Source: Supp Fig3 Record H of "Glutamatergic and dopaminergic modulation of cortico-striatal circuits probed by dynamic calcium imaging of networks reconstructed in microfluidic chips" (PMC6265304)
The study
The authors grow embryonic mouse (C57BL6N) cortical and striatal neurons in two separate chambers of a microfluidic chip, with cortical axons reaching the striatal neurons through one-way microchannels. They record network calcium activity and test glutamatergic and dopaminergic drugs.

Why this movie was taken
The text cites Records H and I for the test of raclopride (a D2/D3 receptor antagonist) with dopamine in the striatal chamber, after the cortical chamber received bicuculline, 4-AP and nimodipine. Which chamber is shown, and whether Record H is before or during the drug, is not stated. Cells about 18-19 days in culture are loaded with Fluo4-AM (brighter when calcium rises), apparently shown in false colour from dark blue to yellow-white. Single small field; epifluorescence, 5X; the methods give one frame every 500 ms. No clock or scale bar.

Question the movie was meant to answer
How does the calcium signal of individual neurons change over time in this condition, and how do the cells' signals relate to each other?

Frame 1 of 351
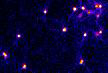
These are mouse cortical or striatal neurons (the chamber is not stated), about 18-19 days in culture, with Fluo-4 reporting calcium in their cell bodies. In the full circuit, cortical axons cross the microchannels and release glutamate onto striatal neurons, most of which are known to be GABAergic medium spiny cells. When a neuron fires, calcium enters through voltage-gated channels and NMDA receptors, and pumps and exchangers then clear it over seconds, so each burst should appear as a fast rise and slower decay.

In the cortical chamber, bicuculline removes GABA-A inhibition, 4-AP prolongs spikes and boosts transmitter release, and nimodipine blocks L-type calcium entry. Together they should favour strong cortical drive. Raclopride with dopamine in the striatal chamber tests what remains when D2/D3 receptors are blocked and D1 signalling is spared.

About fifteen somata stand out: a loose group of neighbours, with dimmer cells and faint haze between them that is probably neurites or out-of-focus cells, and several well-separated neurons. Many are already bright, which could mean a shared burst in progress, or simply high resting fluorescence from heavy dye loading, since Fluo-4 brightness is not absolute calcium. Only changes over time, and whether distant cells change together, can separate these.

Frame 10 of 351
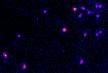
The neurons are clearing calcium together after a burst that must have begun before recording started. Within about 4.5 s at the stated frame rate, nearly every soma dims, including cells far apart, and none rises. This favours the shared-burst reading of the bright first frame over high resting dye signal, although the synchronous onset itself was not recorded.

The cells recover at different rates. Two isolated neurons and the close pairs lose most of their signal within the first 1-2 s, and the haze between somata falls just as early, as expected if it includes thin neurites, which clear calcium quickly. The central neuron and one neuron at the edge of the group stay bright for longer, the latter still the brightest at the end. A lamp change or bleaching should dim all cells in proportion, so these differences argue against either as the sole cause. Slow cells probably took in more calcium, fired longer, or extrude and buffer it differently; display saturation may exaggerate their delay.

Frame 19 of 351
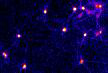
A second network burst begins, and this time its onset is recorded. Calcium keeps falling slowly until about 7 s, then nearly every neuron, including well-separated ones, starts rising within about one 0.5 s frame. Shared synaptic drive, probably glutamatergic, fits this better than independent firing. It could be recurrent excitation if these are cortical cells, or incoming cortical volleys if striatal.

The rise is staggered. The neuron beside the close pair and the central neuron climb at once; an isolated neuron above them jumps a frame later, and the far isolated one brightens most after that, by about 9 s. A lamp step would not give different delays. Late cells may be recruited later or accumulate calcium more slowly. The climb over 1-2 s suggests repeated spikes rather than one.

Haze rises with the first somata and resolves partly into fine strands around cells, supporting calcium entry into neurites. The group-edge neuron was the brightest cell beforehand, but it had nearly levelled off from about 5.5 s. Its brightness at the onset may therefore be mostly high resting fluorescence, with at most a little calcium left from the previous burst.

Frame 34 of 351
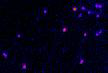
The second burst ends and the neurons return together toward their resting calcium. At about 10 s one cell of the close pair is only just reaching its peak, while the haze is already fading and the second group neuron has begun to decline. Calcium entry is therefore ending at different times in different cells, and neurites clear first. By 11.5 s the two isolated neurons have lost most of their signal.

The central and group-edge neurons are again slow, as after the first burst. The group-edge cell is still brightest at 16.5 s, and it declines slowly even below display saturation, so the delay is not only a display effect. This repeated ranking points to stable cell properties, such as buffering, extrusion or habitual firing length. The far pair differs: it stays bright to about 11.5 s, then drops within a few seconds, suggesting longer firing followed by normal clearance.

No third burst follows in this interval. Synaptic depression and calcium-activated potassium currents are plausible brakes, but neither is shown here.

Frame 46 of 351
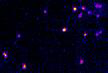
The network fires a third shared burst, starting between 17 and 17.5 s, 10 s after the second. Repetition after a similar quiet period suggests a recovering network that reignites, or returning synaptic input, though one measured interval does not establish a rhythm.

Recruitment order partly repeats. The neuron beside the close pair is already bright at 17.5 s, while the upper isolated neuron brightens strongly by 18.5 s and the far isolated one peaks around 19-20 s. Stable connectivity or firing thresholds could preserve this order. The haze also rises early, and a strand between the group and the close pair becomes visible, probably a neurite filling with calcium.

By 21.5 s the haze has largely gone and the upper isolated neuron has dropped steeply, with the far isolated one, recruited later, following about half a second behind. The central neuron, group-edge neuron and far pair stay elevated. The isolated cells therefore seem to follow the network drive for about as long as it lasts, each shifted by its own delay, while the other cells fire or hold calcium beyond it. The central neuron keeps near its peak longest, about a second longer than the group-edge neuron.

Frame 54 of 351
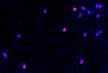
The network is between bursts, and the neurons are clearing the calcium left by the third one. No soma shows a sustained rise from 22.5 to 26.5 s, so synaptic drive strong enough to recruit the group is absent.

The neuron beside the close pair falls steeply in the first 0.5-1.5 s and then levels off. The far pair drops mostly by about 24.5 s, again later than the isolated neurons. Fast-then-slow decay fits pumps and exchangers working quickest at high calcium, with slower release from buffers or mitochondria probably shaping the tail. The two isolated neurons and the close pair barely change, suggesting they are already near resting fluorescence; uniform dimming would not spare them.

The central neuron, the last to leave its peak, declines steadily, while the group-edge neuron settles early at a level that still makes it the brightest cell. By 25-26.5 s it falls only slightly, to about the level it held before the second and third bursts. So much of its brightness between bursts may be resting fluorescence, from dye loading or a higher resting calcium, with a small slow tail on top.

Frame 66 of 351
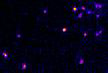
The network fires a fourth shared burst, with calcium rising between 26.5 and 27 s, again about 10 s after the previous onset. The two similar intervals now strengthen the case for a slow rhythm, so the quiet at 26.5 s was simply the end of the normal pause. Such timing suits recovery from synaptic depression or after-hyperpolarisation, or equally periodic cortical input; neither is tested here.

Recruitment order also persists. The central neuron, the neuron beside the close pair and the upper isolated neuron are already bright at 27.5 s, while the far isolated neuron is still dim and peaks around 29 s. The strand between the group and close pair refills early, supporting a neurite.

By 31.5 s the haze and the upper isolated neuron have largely recovered and the far isolated one is more than halfway down, while the central and group-edge neurons stay high. The far pair now separates: one cell rises later and is still bright at 32.5 s after its partner has dimmed. They share the network event, but probably differ in firing duration or calcium clearance.

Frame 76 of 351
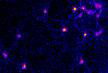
The neurons finish clearing the fourth burst, then fire a fifth. Its onset falls between 37 and 37.5 s, about 10 s after the last. Three similar intervals make chance timing unlikely and favour a slow recovery process or periodic input, still unidentified. By 37 s even the slow central and group-edge neurons have fallen about as low as before any earlier burst, so the network reignites roughly when its slowest cells have cleared. That need not be cause: the brake that lifts could be synaptic or a potassium current rather than somatic calcium.

Recruitment is caught early. The neuron beside the close pair jumps most, the group cells and central neuron rise, and haze and the strand toward the close pair refill. The upper isolated neuron has risen only slightly and the far isolated one hardly at all, matching its usual lateness.

The far pair repeats its split: the cell that stayed bright longer loses most of its signal by about 35 s and has barely responded at 37.5 s, while its partner is already rising. This supports later recruitment as one reason for its late signal, although its lag on the way down is larger than its lag on the way up, so longer firing or slower clearance must add to it.

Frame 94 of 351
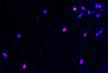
The neurons complete the fifth shared burst and clear its calcium. By 39 s even the late cells, including the far isolated neuron and the slower member of the far pair, are bright, so the whole visible network joins within about 1.5-2.5 s of onset.

Thin processes light up with the somata at 39 s, most clearly one leaving the lone neuron below the close pair. It is still faint at 40.5 s and gone by 41 s, when that soma remains close to its brightest. This fits small neurites emptying quickly because of their high surface-to-volume ratio, while the soma integrates calcium over repeated spikes.

By 42 s the haze, upper isolated neuron and close pair have largely recovered, whereas both far-pair cells remain bright until a steep fall by 43.5 s. Their earlier split is therefore weaker here and varies between bursts. The central and group-edge neurons again decay slowest.

At 46.5 s, roughly when a sixth burst would be due, there is no clear network-wide rise.

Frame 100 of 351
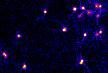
The network fires its sixth shared burst, with onset between 46.5 and 47 s, so the quiet at 46.5 s was just the end of the pause. Another interval of about 10 s strengthens the evidence for a slow network rhythm, though whether recovery from refractoriness or periodic input sets it remains open.

The neuron beside the close pair and the central neuron lead, rising most sharply in the first 0.5 s, with the group cells close behind. The upper isolated neuron follows strongly by 47.5 s, and the far isolated neuron by about 48 s, preserving the usual order.

The lone neuron below the close pair has a visible process at 47 s, but its soma brightens strongly only at about 48 s. Early synaptic calcium entry into a dendrite could explain this, as could faster filling of a thin neurite; the process might also belong to another cell.

One close-pair cell and a group neuron become more distinct by 49-49.5 s as surrounding haze thins, so somatic calcium outlasts neurite calcium again.

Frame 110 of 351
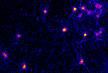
The neurons clear the sixth burst, then start a seventh early, between 54 and 54.5 s. This is only 7.5 s after the previous onset, so the roughly 10 s rhythm is not fixed. A noisy recovery threshold, perhaps with incomplete recovery from synaptic depression, could allow early ignition; irregular cortical input could too. Strictly periodic input now looks less likely.

Recovery order repeats: the upper isolated neuron drops within 1 s of 49.5 s and the far isolated one by 51 s, the far pair falls mainly between 51 and 52 s, and the neuron beside the close pair is low by 53 s. This time the group-edge and central neurons clearly hold residual calcium when the burst starts, well above their levels before earlier bursts. The network therefore does not have to wait for its slowest cells to clear.

At 54.5 s the neuron beside the close pair jumps most, while the far isolated cell has risen only slightly, as usual. Both far-pair cells are rising, one more strongly. The group-edge neuron also starts to climb within the same half second, from its raised level and by less than most of its neighbours, so it neither leads nor sits out this burst.

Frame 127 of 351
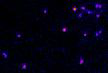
The neurons complete the early seventh burst and then clear its calcium. By 56 s every visible cell has joined, so early ignition did not prevent full recruitment. The burst is nonetheless the briefest so far: the haze stays above half its peak for about 2.9 s, against 3.1-3.6 s in the five before it, and the far isolated neuron also recovers early. A network with partly recovered synapses could still ignite every cell yet run out of drive sooner, so residual synaptic depression remains possible.

Two fine processes diverging from the lone neuron below the close pair are also lit at 56 s, probably dendrites or axon branches. They vanish by 57.5 s while its soma stays bright, again consistent with faster clearance in thin neurites. One close-pair cell likewise outlasts the haze.

The isolated neurons, the close pair and the lone neuron fall steeply by 59 s. Both far-pair cells dim nearly together, so their earlier split is hardly evident here. The central neuron declines slowly, and the group-edge neuron is still brightest at 63 s.

No eighth burst has begun by 63 s, 8.5 s after the seventh's onset. This pause already exceeds the preceding interval, further supporting variable timing.

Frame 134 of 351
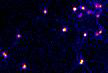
The network fires its eighth shared burst, igniting between 63 and 63.5 s, about 9-10 s after the seventh. The early seventh was therefore an exception within a cycle that usually lasts near 10 s. A recovery process with variable threshold fits, though irregular input is not excluded.

The neuron beside the close pair again jumps most in the first 0.5 s, joined by the second group neuron, the central neuron and one far-pair cell. The upper isolated neuron follows by 64 s. The far isolated neuron and the lone neuron below the close pair brighten strongly only by 65 s, when all visible cells have joined.

Around the close pair, diffuse signal and the strand to the group fill first, and the somata stand out only by 65 s, as if neurites receive or carry activity before somatic calcium builds up.

By 66.5 s the far isolated neuron is already dimming and the haze is thinning, while most other somata stay high. The lone neuron's process remains faintly visible beside its bright soma, so neurite clearance is less prompt here, probably because firing continues.

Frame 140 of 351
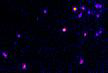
The neurons clear the eighth burst together, and no soma shows a sustained rise from 66.5 to 69.5 s, so network drive has ended. Both isolated neurons lose most of their remaining signal by 67.5-68 s, and the close pair falls almost as fast, one cell briefly outlasting its partner.

The lone neuron below the close pair stays bright until about 67 s, then drops steeply by 68 s, after its faint process has disappeared. This supports the earlier guess that continued calcium entry kept the process visible, with clearance dominating once firing stopped. The neuron beside the close pair also falls mainly by 68.5 s.

The far pair splits modestly again, one cell dimming ahead of the other. The central neuron declines gradually, and the group-edge neuron leaves display saturation only after about 68 s and remains brightest. Its slow recovery thus persists through another burst, consistent with stable calcium handling or longer firing, which these data cannot separate.

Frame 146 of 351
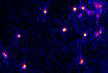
The network fires its ninth shared burst, with calcium first rising between 71 and 71.5 s, only about 8 s after the eighth. Calling the early seventh an exception within a roughly 10 s cycle now looks too strong: intervals vary between about 7 and 10 s, and the recent ones are shorter. Ignition from a noisy recovery threshold fits this, as would irregular cortical input.

At 71.5 s the second group neuron and the haze around the group brighten slightly, while the neuron beside the close pair has barely changed. That neuron then jumps most by 72 s, so it may be a strong responder rather than the initiator. The central neuron, the group-edge neuron and one far-pair cell rise with it; the other far-pair cell catches up at 72.5 s. The group-edge neuron starts from a raised level, so its new entry probably adds to calcium left by the eighth burst.

Both isolated neurons become bright by 72.5 s, the far one almost level with the upper one. Its delay therefore shrinks in this burst, and recruitment order is a tendency rather than a fixed sequence. The strand between the group and the close pair refills as before.

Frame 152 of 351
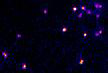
The neurons complete the ninth shared burst and begin clearing it. The lone neuron below the close pair and the far isolated neuron become strongly bright by 73 s, so the shorter pause again did not prevent full recruitment. A group neuron that was barely distinct from the surrounding haze stands out by 73.5 s, then fades by 75 s, so it probably fires only briefly.

The lone neuron's fine process is clearest at 73.5-74 s, while its soma is near peak, and is nearly gone by 75 s with the soma still bright, repeating the faster clearance of thin neurites. The haze also thins from 74.5 s, suggesting that network drive is ending about 3 s after onset.

The far isolated neuron dims first, already at 74.5 s; the upper isolated neuron drops steeply by 75 s, and the close pair by 75.5 s. In the first five recorded onsets the far isolated neuron recovered after the upper one, so its active period has shortened, perhaps because it now stops firing sooner. The far pair, central and group-edge neurons remain high, so the broad division into quick and slow cells persists even though burst intervals vary. That favours cell-specific firing duration or calcium handling over timing of the network cycle.

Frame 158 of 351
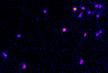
The neurons clear the calcium left by the ninth burst. No soma shows a sustained rise between 75.5 and 78.5 s, so synaptic drive has stopped and extrusion and buffering dominate. The pause is still only about 7 s after onset, too short to say whether the faster pace continues.

The lone neuron below the close pair drops steeply up to about 76.5 s, and the neuron beside the close pair by about 77 s; both then level off. The isolated neurons and close pair are near rest by 76 s. Both far-pair cells reach half of their own peak rise together, at about 76.5 s. The brighter one only looks slower, so the split seen in earlier bursts has closed here.

The group-edge neuron leaves display saturation about 5 s after onset, much as after the eighth burst, then falls only slowly while the central neuron keeps dimming. Slow mitochondrial calcium release or continued firing could sustain it. If these are cortical cells, nimodipine makes prolonged L-type entry unlikely; if striatal, it remains possible.

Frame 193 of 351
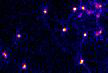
The network keeps cycling through shared bursts, but its timing becomes more irregular. A tenth burst starts at about 81 s, 9.5 s after the ninth, and an eleventh follows only 5.5 s later, at about 86.5 s; the twelfth starts between 94 and 94.5 s, 8 s after that. The eleventh begins while the group-edge, central and beside-the-pair neurons still hold much of the calcium from the tenth. It recruits every visible cell yet is the briefest so far, the haze lasting about 2.4 s at half height. Ignition therefore needs little recovery, while the length of the burst may need more, as partial synaptic depression would predict.

One group neuron, the cell above the strand toward the close pair, responds far more strongly in the tenth and eleventh bursts than before, so single cells can join more fully without the network changing pace.

The far isolated neuron is still dim at 95 s, when the upper isolated neuron and the neuron beside the close pair are bright; it joins by 96 s. Both isolated neurons recover early, by 90.5 s. At 94 s the central neuron is nearly cleared, while the group-edge neuron keeps a modest excess.

A faint strand from the lone neuron toward the neuron beside the close pair fills at 88 and 96 s. It is probably a neurite, but shared filling does not prove a synapse between them.

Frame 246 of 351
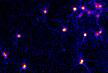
The network still fires full shared bursts after two minutes, starting at about 104, 112 and 120.5 s, so the intervals are 8-9.5 s. Its responses are weakening, however. The haze, both isolated neurons and several group cells now rise about 25-40% less than in the first bursts. The resting level of the isolated neurons has hardly moved, and the lone neuron rises as much as ever, so uniform bleaching alone does not explain it. Less drive per burst or fewer spikes per cell are possible, as is slow dye loss.

Cell-specific behaviour persists. The isolated neurons fall steeply by 116 s, while the group-edge neuron keeps a little extra calcium at 120 s and the central neuron has cleared. At 121.5 s the upper isolated neuron is bright and the far isolated one lags, joining more fully by 122.5 s, when the lone neuron's curved process also refills.

The neuron beside the close pair is slowing. In the burst of 112 s it falls mainly between 116 and 117.5 s, reaching half about 2 s after the upper isolated cell. That lag was about 1 s in the eighth and ninth bursts and has lengthened step by step since, so it looks like a gradual shift toward longer firing or slower clearance rather than a single exception. No lasting step in activity suggests a drug effect switching on here.

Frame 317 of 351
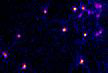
The network is still firing shared bursts after two and a half minutes, but irregularly: a brief one starts at about 126.5 s, only 6 s after the last, and later ones at about 136, 145.5 and 156.5 s, the last pause being 11 s. As in the other early bursts, the one at 126.5 s is short yet reaches all visible cells. Recruitment order holds: the neuron beside the close pair rises strongly by 157 s, while the far isolated neuron is still dim and joins by 158-158.5 s. At 156 s the group-edge neuron is again brightest, but at about its usual pre-burst level.

The neuron beside the close pair declines slowly, still partly bright at 152.5 s, well after both isolated cells have dimmed by 150 s. Its lag behind them is now 3-4 s, so the shift toward longer firing or slower clearance continues. The lone neuron also stays bright longer than it did at first.

The far pair has exchanged roles. The cell that rose first and recovered first in the early bursts still rises first at 157 s, but it now outlasts its partner by about a second. Firing length or calcium handling has therefore changed in at least one of them, independently of recruitment order.

Peaks keep shrinking, to roughly half of their early size in the isolated neurons and less in some group cells. This holds when whole bursts are compared, so burst phase does not explain it. Reduced drive is plausible, with dye loss or bleaching contributing.

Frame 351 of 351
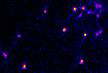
The network completes another shared burst, which began at about 165.5 s, then ignites the last one between 174 and 174.5 s, so both final intervals are 9 s. The far isolated neuron is again late, still dim at 175 s when the central, group-edge and second group neurons have risen.

The lone neuron's process still fills during both bursts, faintly, and is visible at about 168 s. Its calcium entry continues even though the haze around the group rises less than half as much as in the first bursts. The decline in haze and in many somata therefore continues to the end without stopping the rhythm.

The neuron beside the close pair fades slowly from about 168.5 s and is low by 174 s, reaching half of its rise some 3.5 s after the isolated cells, then jumps within the next second. Its longer lag has built up gradually over the second half of the recording, favouring a lasting shift in firing duration or calcium clearance in this cell. In the far pair, the first cell to rise at 175 s is also the one that outlasted its partner, so its longer signal reflects longer firing or slower clearance, not late recruitment.

Shared excitation thus sets when cells fire, while cell-specific properties probably shape each decay. With the drug state of this record unstated, none of this can be assigned to raclopride.

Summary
Cultured cortical or striatal neurons fire repeated network bursts. Calcium enters somata and neurites during each burst and is then cleared over seconds. The first frame catches one burst already in progress. Twenty more onsets follow, the first at 7.5 s and the last at 174.5 s, cut off by the end. Intervals were 9.5-10.5 s until 47 s, then varied between 5.5 and 11 s (mean over the movie 8.8 s), with early bursts at 54.5, 86.5 and 126.5 s.

All visible neurons joined each burst, mostly within 1-2.5 s, so shared, probably glutamatergic, excitation is likely. Recurrent excitation would supply it in cortex, and cortical axons in striatum. Recruitment was ordered: the far isolated neuron followed the upper one, and the lone neuron and one close-pair cell usually came later still. Haze and fine processes filled early and cleared before somata. The central and group-edge neurons recovered slowly, carrying clear residual calcium into the next burst only after short pauses. Bursting persisted to the end, but haze and many somatic responses shrank to about half or less.

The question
Partly answered. Each neuron shows a fast calcium rise and a slower decay, repeated with every other neuron, including distant ones. The frames show the shared high state (frame 1), the rest between bursts (frame 54), ordered onsets (frames 110 and 351) and unequal recovery (frame 152). Cells share burst timing but differ in recruitment delay, decay and slow drift.

The movie cannot show who drives whom: sampling is about 0.5 s, and display saturation hides peak sizes in the brightest cells. Record I shows the same neurons bursting less often, typically every 12-13 s, with several cells eventually staying bright between bursts. Because neither the order nor the drug state of the two records is stated, the difference cannot be assigned to raclopride or dopamine.

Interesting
1. Short pauses precede brief bursts. Haze duration rises with the preceding interval (rank correlation 0.7 over 18 intervals) but not with the following one, and the early bursts still recruit every cell. Partly recovered synapses would explain this; in bicuculline-treated cortical cultures, synaptic depression is thought to end network events and slower adaptation to space them [PMC3795681]. Confidence is moderate for the pattern, low for the cause. Vary extracellular calcium to change release and depletion.

2. The group-edge neuron is always the brightest between bursts. After 10 s pauses it has nearly levelled off, so high resting fluorescence probably explains much of this; after short pauses it carries real residual calcium. Ratiometric imaging with patch recording would separate resting calcium, dye loading and slow extrusion.

3. Cells drift differently. The neuron beside the close pair and the lone neuron stay active longer, the far isolated neuron becomes briefer, the far pair exchanges its recovery order, and one group neuron responds more strongly from the tenth burst while its neighbours weaken. Uniform bleaching would not do this. Confidence in the drift is fairly high, in its cause low. Extract raw ΔF/F and compare drug, vehicle and washout recordings.

